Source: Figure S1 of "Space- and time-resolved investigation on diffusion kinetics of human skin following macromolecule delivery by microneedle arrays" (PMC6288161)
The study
The authors press a Nanopatch, a dense array of microprojections coated with rhodamine-labelled dextran (70, 500 or 2000 kDa), into excised human abdominal skin for 2 min, then follow the dextran by multiphoton microscopy to measure diffusion in each skin layer.

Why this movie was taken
It is one of four videos (S1 to S4) giving representative image stacks over all depths and times. Which dextran size, and which skin preparation, this file shows is not stated; 70 kDa is likely from the file order but unsure. It is a single-panel 3D reconstruction in a tilted box. Red is probably the 550–670 nm rhodamine dextran channel. Stacks cover 500 × 500 µm in 5 µm depth steps; imaging starts about 5 min after patching and lasts 30 min, with analysis at 2 min steps. The printed clock appears to be a frame counter, not real time; the first frame reads 1 s and the last 0 s, so frames may not run in simple time order.

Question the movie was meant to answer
Where is the dextran in the skin after patch application, and does its distribution or intensity change over time and depth?

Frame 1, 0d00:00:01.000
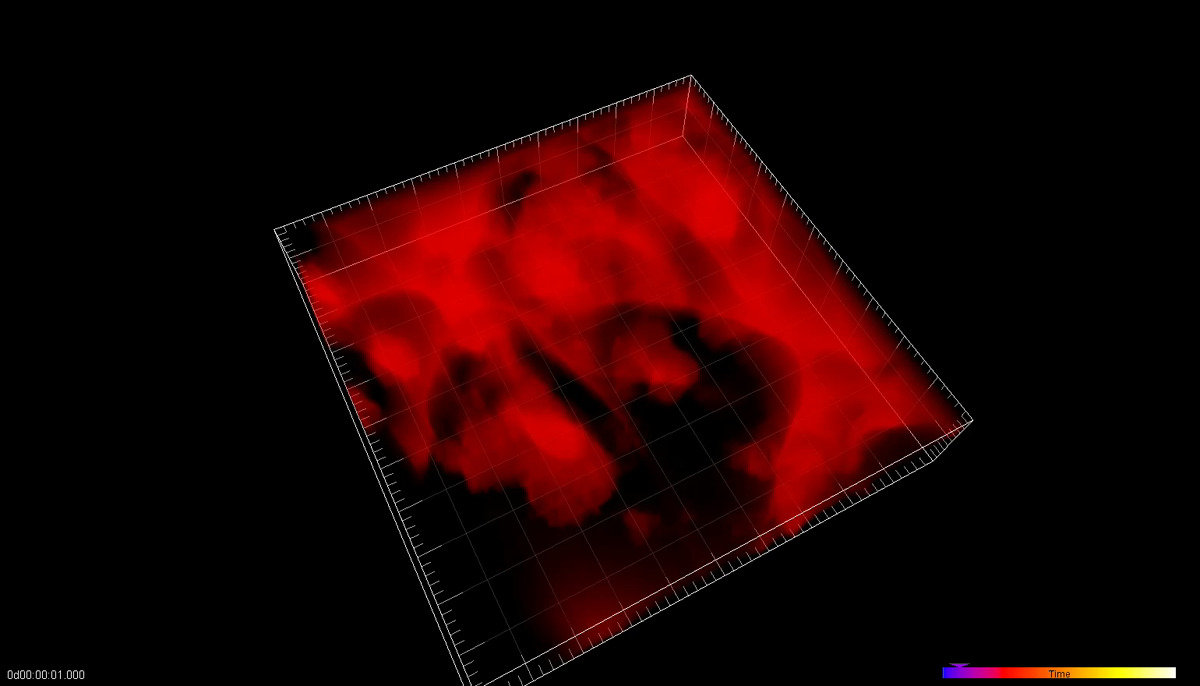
The tissue is excised human abdominal skin, whose outer barrier, the stratum corneum, normally keeps out molecules as large as dextran. Beneath it lie the tightly packed keratinocytes of the viable epidermis, then the dermis, a hydrated mesh of collagen and matrix. The microprojections pierce the barrier and release rhodamine-dextran as their coating dissolves. Dextran of this size crosses intact membranes poorly, so it should move mainly through the fluid between cells and matrix fibres, or enter cells the projections have damaged. With no blood or lymph flow in excised skin, passive diffusion should dominate unless the skin itself moves, and the experiment asks how fast it proceeds in each layer.

Here the dextran already occupies broad, connected regions with brighter patches, and no grid of puncture sites shows. The grid does exist: a companion recording of apparently the same field, probably skin autofluorescence, shows a row of dark slits about 100 µm apart, matching the 100 µm between protrusion lines on one blade-like version of the patch [PMC4890175]. Dextran from neighbouring slits has therefore probably merged, over the surface or by sideways diffusion, before imaging began about 5 min after patching. Delivery is uneven: a large, curved-edged territory holds almost no dextran apart from a few islands. Tissue signal covers most of it in the companion recording, with a slit at the main island but no clear row beyond it, so it is more likely skin the projections missed or barely entered than an empty furrow. Neither recording marks epidermis or dermis, so depth cannot be assigned.

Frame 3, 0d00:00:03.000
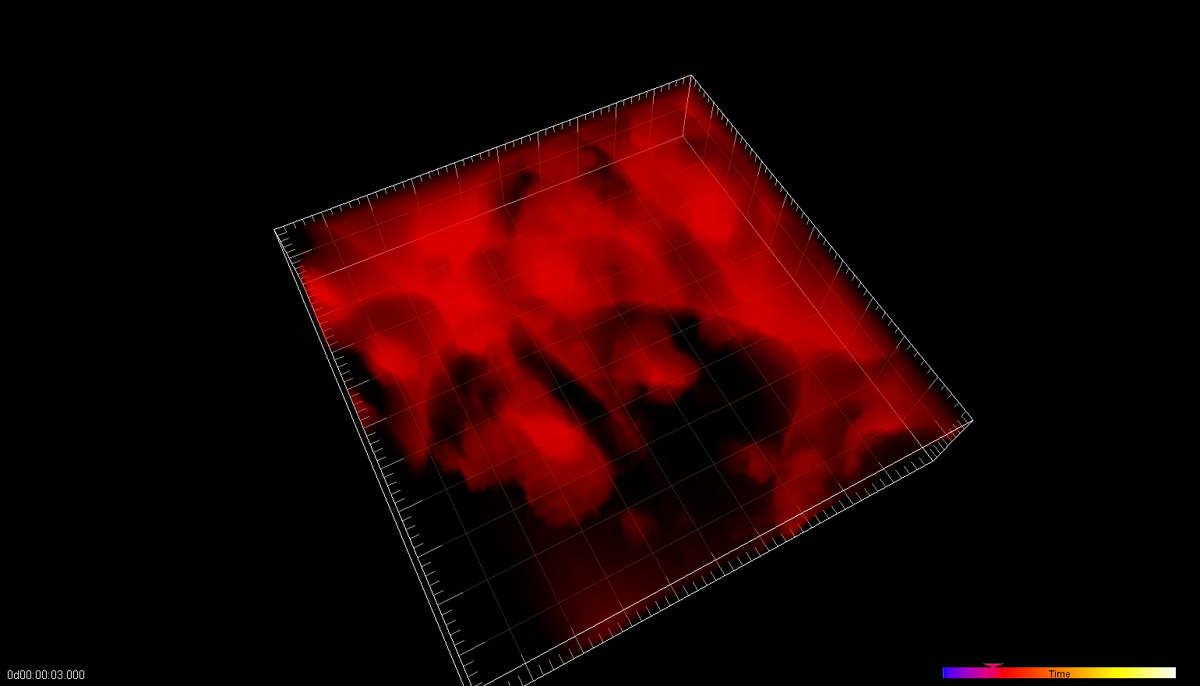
The dextran sheet is emptying from one end. Between the empty territory and the near corner of the box it loses about half its signal in two steps, uncovering an arched deposit, while the same sheet farther from that corner still holds most of its dextran. Elsewhere losses are small, mainly in weak pockets of the sheet toward the far corner. The island stays bright, and dextran rises modestly along its margin, in the cleft between it and the large deposit, and in the faint haze near the adjoining box side.

Diffusion down the concentration gradient could lower a thin deposit this way, but it should not start so sharply at one end. In the companion recording of the field, dextran-free tissue signal appears in this part of the sheet over the same steps. Skin recovering from compression, or swelling, has therefore probably brought unlabelled tissue into the imaged depth and displaced dextran-rich fluid or labelled tissue. Bleaching cannot produce the local gains, though it may add to the losses. The curved edge of the empty territory barely moves and its interior does not fill, so no dextran front crosses it.

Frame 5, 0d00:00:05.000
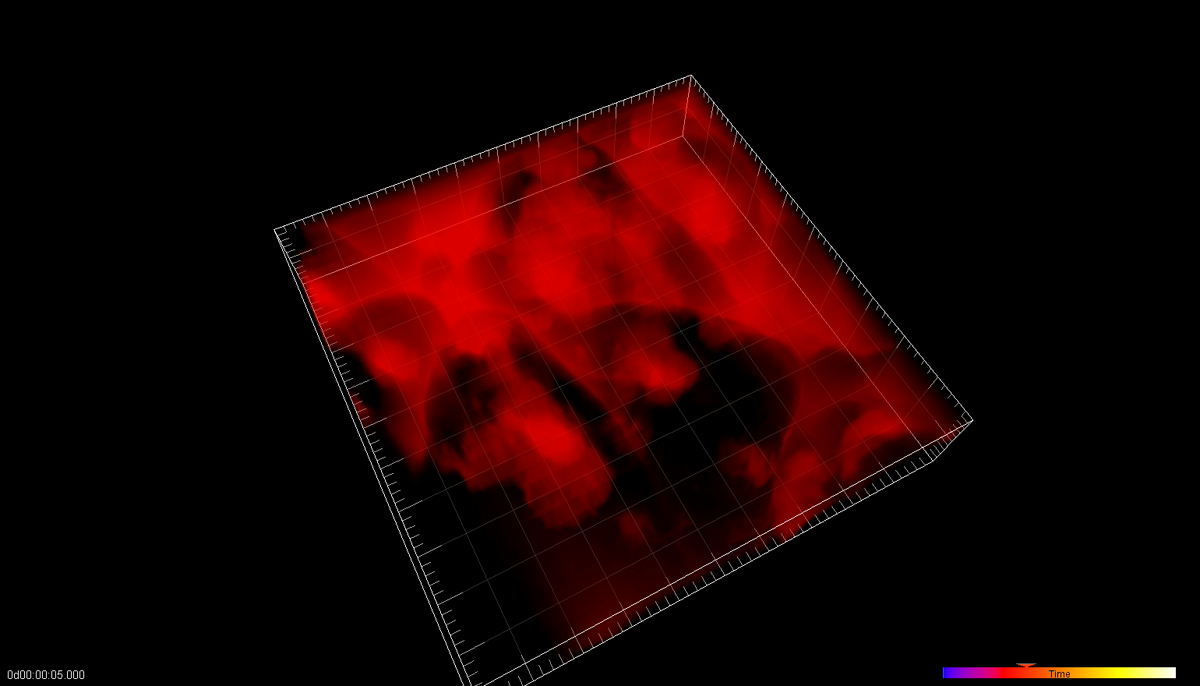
The boundary of dextran loss advances along the sheet, away from the near corner. Tissue that has already emptied changes little, the next stretch between the empty territory and the adjacent box side loses more than 40% of its signal, and the stretch beyond it loses only a few per cent. The arched deposit dims slightly but stands out because its surroundings have emptied.

A loss that travels in order from one end does not look like bleaching, which should act wherever the laser scans, or like a deposit emptying through its own edges. It fits unlabelled tissue tilting or swelling progressively into the imaged depth, and tissue signal in the companion recording of the field advances at the same pace. Dextran also rises where it was scarce, along the island's outer margin and in the cleft beside the large deposit, so local spread or tissue sliding is under way as well. The island keeps its outline to within a few micrometres, and the interior of the empty territory still does not fill.

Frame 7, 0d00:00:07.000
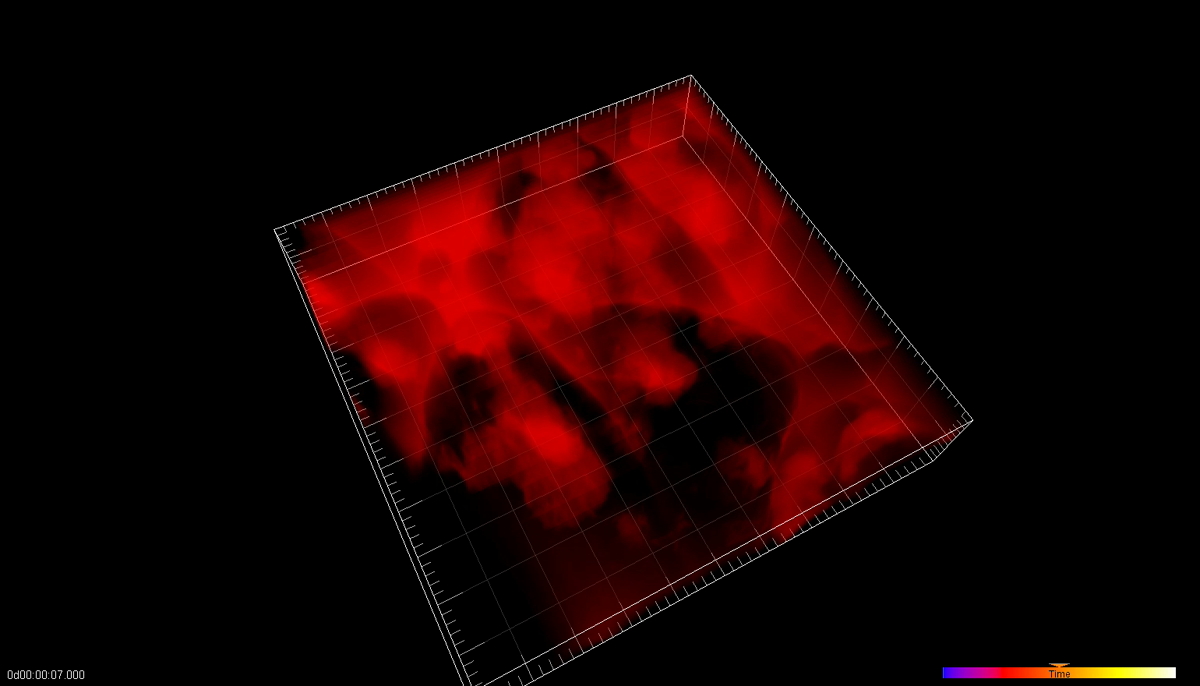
The front of dextran loss keeps moving along the sheet, by roughly 30 µm over these two steps if the box is 500 µm wide. The stretch nearest the adjacent box side and just past the earlier boundary now dims most, while the corner already emptied changes little. The large deposit also shrinks back along the wall that faces the cleft. Small gains continue beneath the arched deposit, at the island's margin and in the cleft.

If each frame is one 2 min step, which is only a guess, 70 kDa dextran, with a hydrodynamic radius near 6.5 nm [PMC4368817], would travel about 130 µm through free fluid over this interval. The island's outline moves far less, so its dextran is strongly hindered, bound, or bordered by a surface with no tissue to enter. Larger dextrans would spread more slowly, so this reading depends on the unstated size. The ordered front is better explained by tissue entering the imaged depth than by this slow spread, although bleaching may add a little loss everywhere.

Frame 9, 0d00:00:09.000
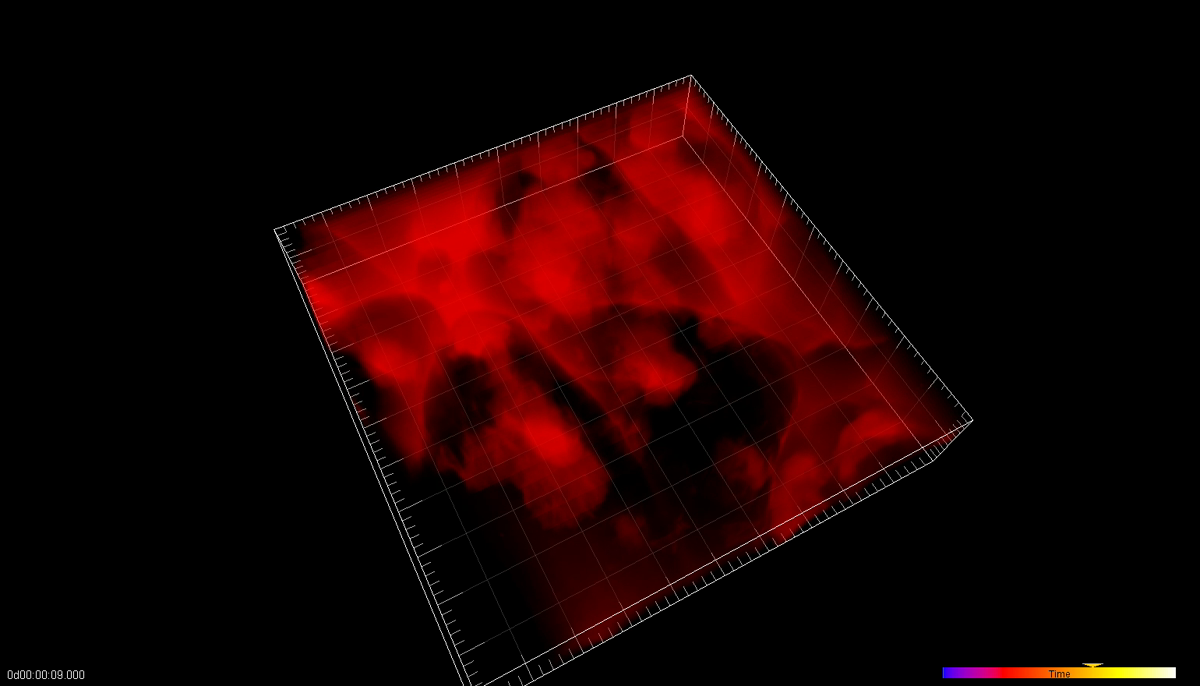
Dextran loss continues to travel along the sheet, with no sign yet of levelling off. The stretch midway between the near and far corners now loses most, about a fifth of its signal, and the emptied tissue by the near corner dims only slightly. The island hardly changes shape, the large deposit keeps drawing back from the cleft, and dextran rises a little beneath the arched deposit and in the haze along the other near box side.

Scale helps here. If the box is 500 µm wide, the island is about 75 µm across, wider than several keratinocytes side by side, and the companion recording shows one of the dark slits within it. It is therefore probably dextran left around a single puncture, spread over many cells' width, and not one loaded cell. The slits narrow over these steps, as expected if skin stretched by the projections is closing. Earlier work saw such holes start to close within a minute of patch removal [PMC4890175]. That recovery could also shift the surrounding tissue, which would explain a moving loss better than bleaching alone.

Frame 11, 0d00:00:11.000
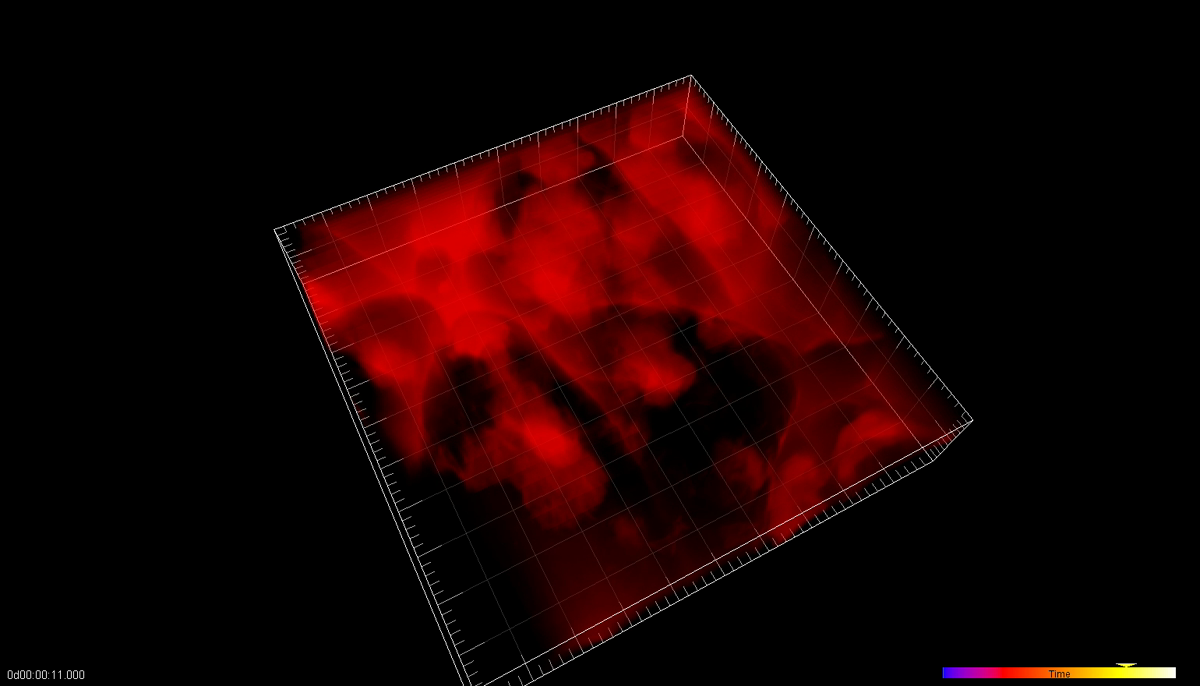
The dextran front moves on toward the far corner. The next stretch of the sheet there, steady until recently, now loses about an eighth of its signal, while tissue emptied earlier fades only slowly. The large deposit continues to shrink on its cleft side. The haze near the other near box side brightens, so dextran is being gained in places while it is lost in others.

The elapsed time makes the island's stable margin more telling. If each step is 2 min, about 20 min have passed, and even a strongly hindered diffusivity of 1 µm²/s would spread dextran roughly 50 µm, much of the island's width. Its area at a fixed brightness has changed by only a few per cent, so its dextran is probably bound, trapped, or bordered by a surface instead of accessible tissue. The haze is the better candidate for slow spread from beyond the field or from depth, although labelled tissue or fluid moving into view would look alike.

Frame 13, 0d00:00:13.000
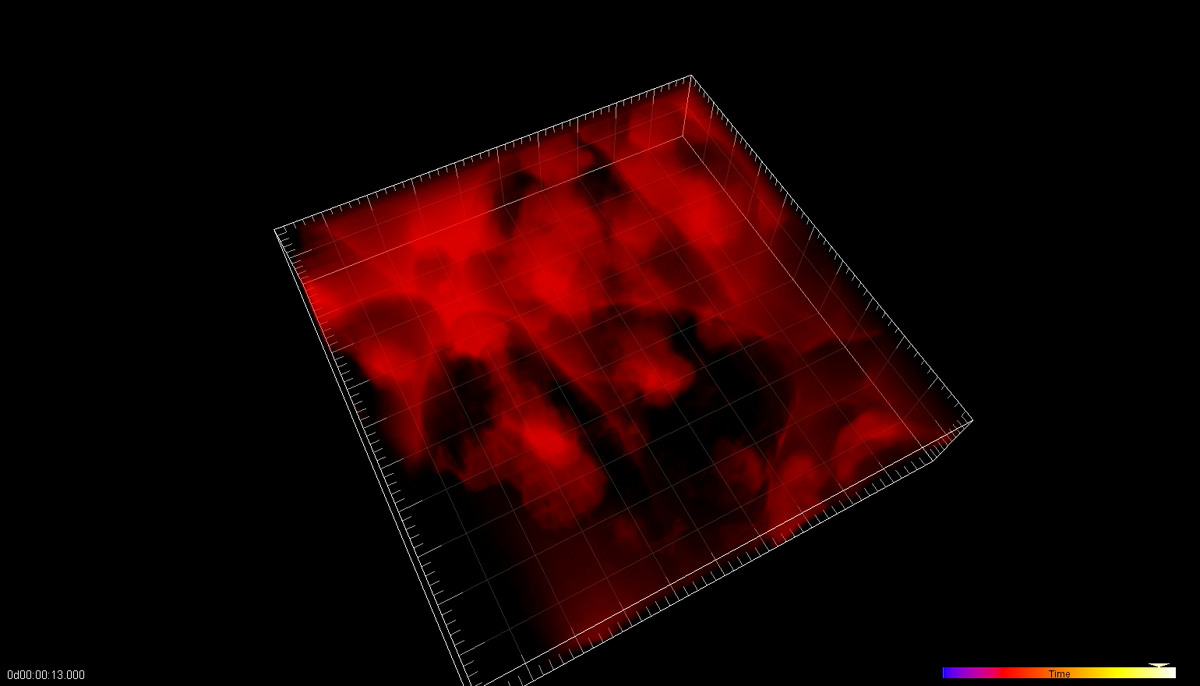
The dextran is still being redistributed. Loss continues in the part of the sheet toward the far corner, where the signal drops by a further seventh in two steps, about as fast as over the previous two. Tissue near the near corner, emptied long before, now changes little, so the field looks quieter than it is. The haze by the other near box side keeps brightening, and the large deposit keeps narrowing beside the cleft, while the island holds its place.

The time marker is almost at its end, and about 15 time points would fit a 30 min recording at 2 min steps, which supports that guessed interval. The front has by then crossed some 200 µm of the sheet in order, with dextran-free tissue signal replacing it in the companion recording. Tissue repositioning probably explains this part best. Retention around puncture sites explains the island better, although a visible outline marks only a brightness threshold, and a deposit that dilutes as it spreads can keep its outline.

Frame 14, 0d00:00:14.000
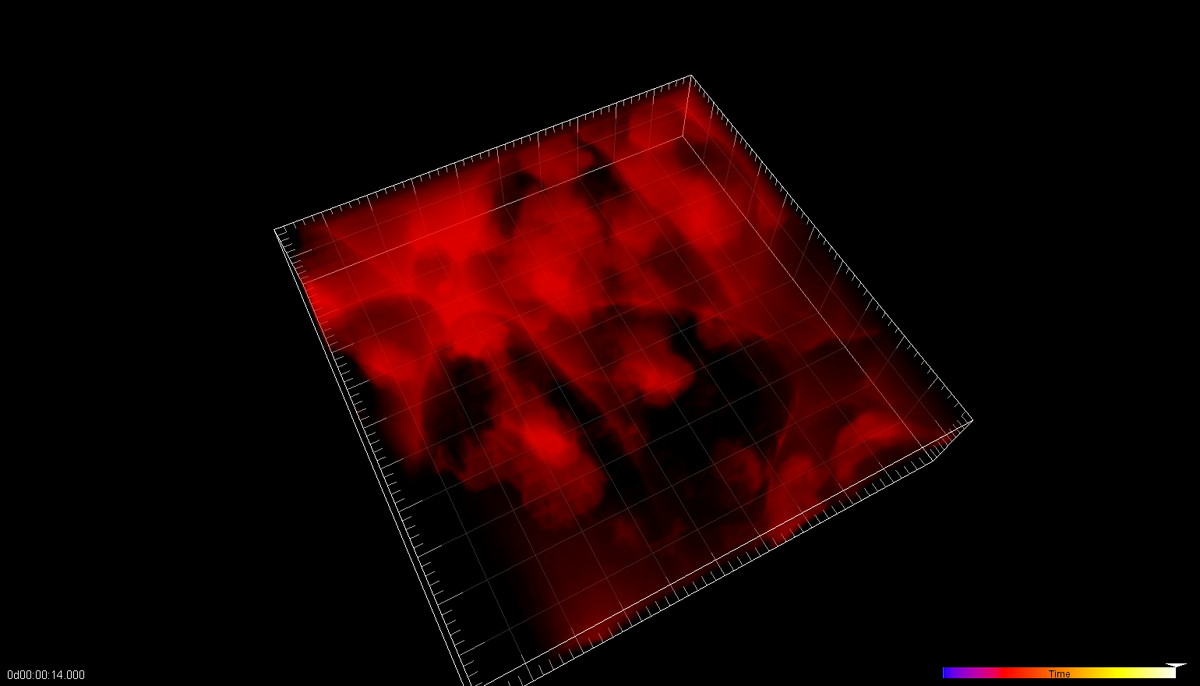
The dextran changes on the same course over this last single step. The sheet toward the far corner loses another 8% or so, about the rate of each earlier step, and the haze near the other near box side gains slightly. The island matches the previous time point closely, while saturated dextran-rich tissue far from the front does not change measurably, so the loss exceeds frame-to-frame variation.

The time marker has now reached its end without a plateau in the moving front. Loss across the whole field has slowed, because the tissue that emptied first has little left to lose, but the local process has not stopped. Bleaching would slow as the remaining signal shrinks, and a closed diffusing deposit would slow as gradients flatten. A front that persists at the edge of still-bright tissue fits continuing movement of the skin or of the fluid on it. How far dextran has moved between depths remains unresolved in this projected view.

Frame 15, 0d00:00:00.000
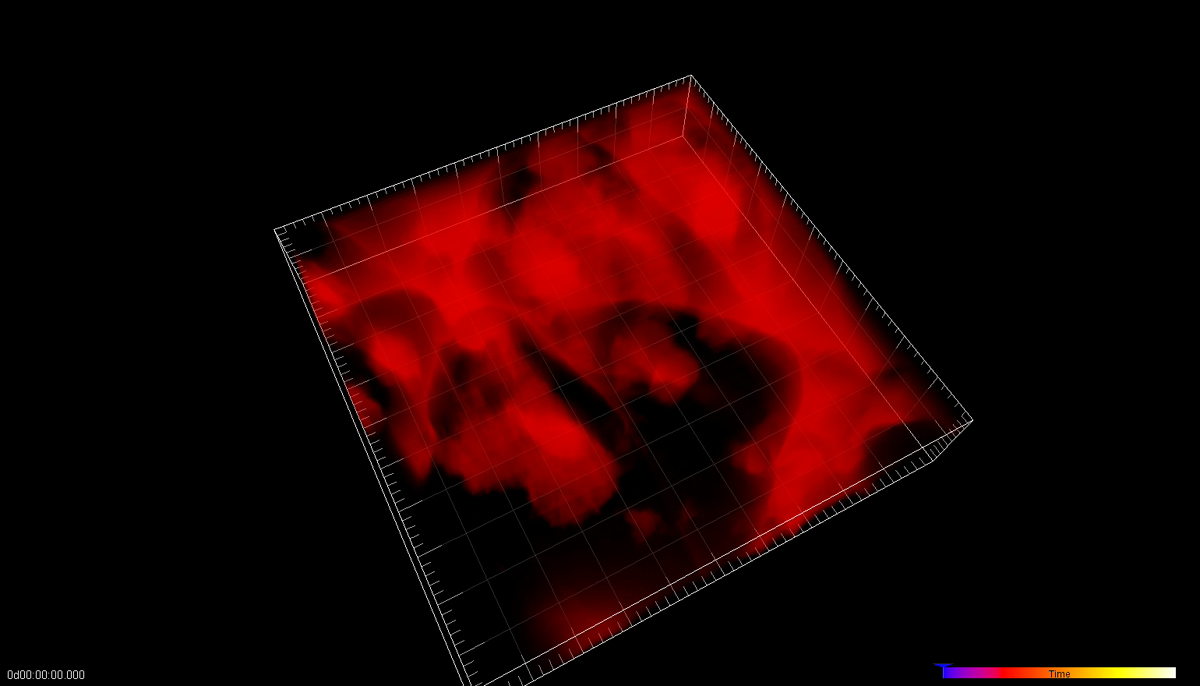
The skin has not refilled with dextran: the time marker has jumped back to the start, so this is the earliest time point and the pair compares start with end. At the start, dextran fills the tissue between the empty territory and the adjacent box side almost evenly, hiding the arched deposit that later stands out there. That tissue loses most of its signal, while the island and the territory's curved border stay nearly in place.

Read forward, some tissue also gains signal. The compact haze by the other near box side spreads and the sheet toward the left box side brightens. The cleft beside the large deposit shifts roughly 15 µm toward it: the deposit's wall recedes while the cleft's other wall brightens. Bleaching cannot produce these gains. In the companion recording, skin around the large deposit slides about 7 µm the same way, the slits narrow, and dextran-free tissue signal replaces the lost sheet in step with its loss. Tissue movement therefore probably accounts for much of the change. Dextran may also have diffused, most plausibly into the haze, and bleaching may contribute to the loss.

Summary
The microprojections breach the stratum corneum and deposit rhodamine-dextran in excised skin. With no blood or lymph flow, it should then move mainly by diffusion through the fluid between cells and fibres, unless the skin itself moves. Clock 0 is the earliest time point, although it plays last; if each count is a 2 min step, the series covers about 28 min, starting about 5 min after patching.

At clock 0–1, dextran fills broad, merged deposits around a nearly empty, curved territory. From clock 1, loss starts in the sheet at the near corner, uncovers an arched deposit by clock 3–5, and advances along the adjacent box side as a front that covers about 200 µm. It is still moving at clock 14. The island keeps its shape throughout, while the large deposit shrinks on its cleft side. The haze spreads by clock 1 and brightens again from about clock 7. A companion recording of apparently the same field, probably skin autofluorescence, shows dextran-free tissue signal replacing the sheet in step with the loss, tissue sliding several micrometres, and puncture slits narrowing. Tissue movement probably explains much of the change, with local spread and bleaching possibly contributing.

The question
The movie answers partly. Clock 0 and 1 show where dextran lies across the skin: in uneven, connected deposits with sparsely labelled gaps. Comparing clock 1, 3, 5, 9 and 14 shows that distribution and intensity change: loss travels along the sheet while the haze and the far wall of the cleft gain. The gains and the ordered front argue against bleaching alone, and the companion recording argues against reading the loss as diffusion.

Depth is not resolved: the tilted projection overlays layers, and nothing marks epidermis or dermis. The movie therefore gives no layer-specific diffusivity and cannot confirm the dextran's size.

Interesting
1. The sheet empties as a travelling front while the island, which contains a puncture slit, persists. Skin recovering or swelling into the imaged depth could displace dextran-rich fluid or labelled tissue, while dextran around the puncture is retained. Confidence is high for the front, moderate for tissue movement, low for retention. Depth profiles aligned to the skin surface at each time, and photobleaching recovery in both places, would test it.

2. An oval, poorly labelled pocket beside the large deposit becomes darker while tissue signal there stays strong in the companion recording. It is therefore unlikely to be a hollow running through the imaged depth, and could be a dermal papilla ringed by labelled epidermis or an unpenetrated patch. Confidence is low. Collagen second-harmonic signal, or later histology, would identify it.

3. The large deposit's brightest area shrinks by more than half, and the cleft beside it shifts about 15 µm toward it. Sliding skin probably explains part of the shift, with dextran dilution or bleaching adding to the shrinkage. Confidence is high for the change, low for its mechanism. Immobile beads would track tissue movement; comparing dextran sizes at equal exposure would test diffusion, because larger dextran should leave more slowly.

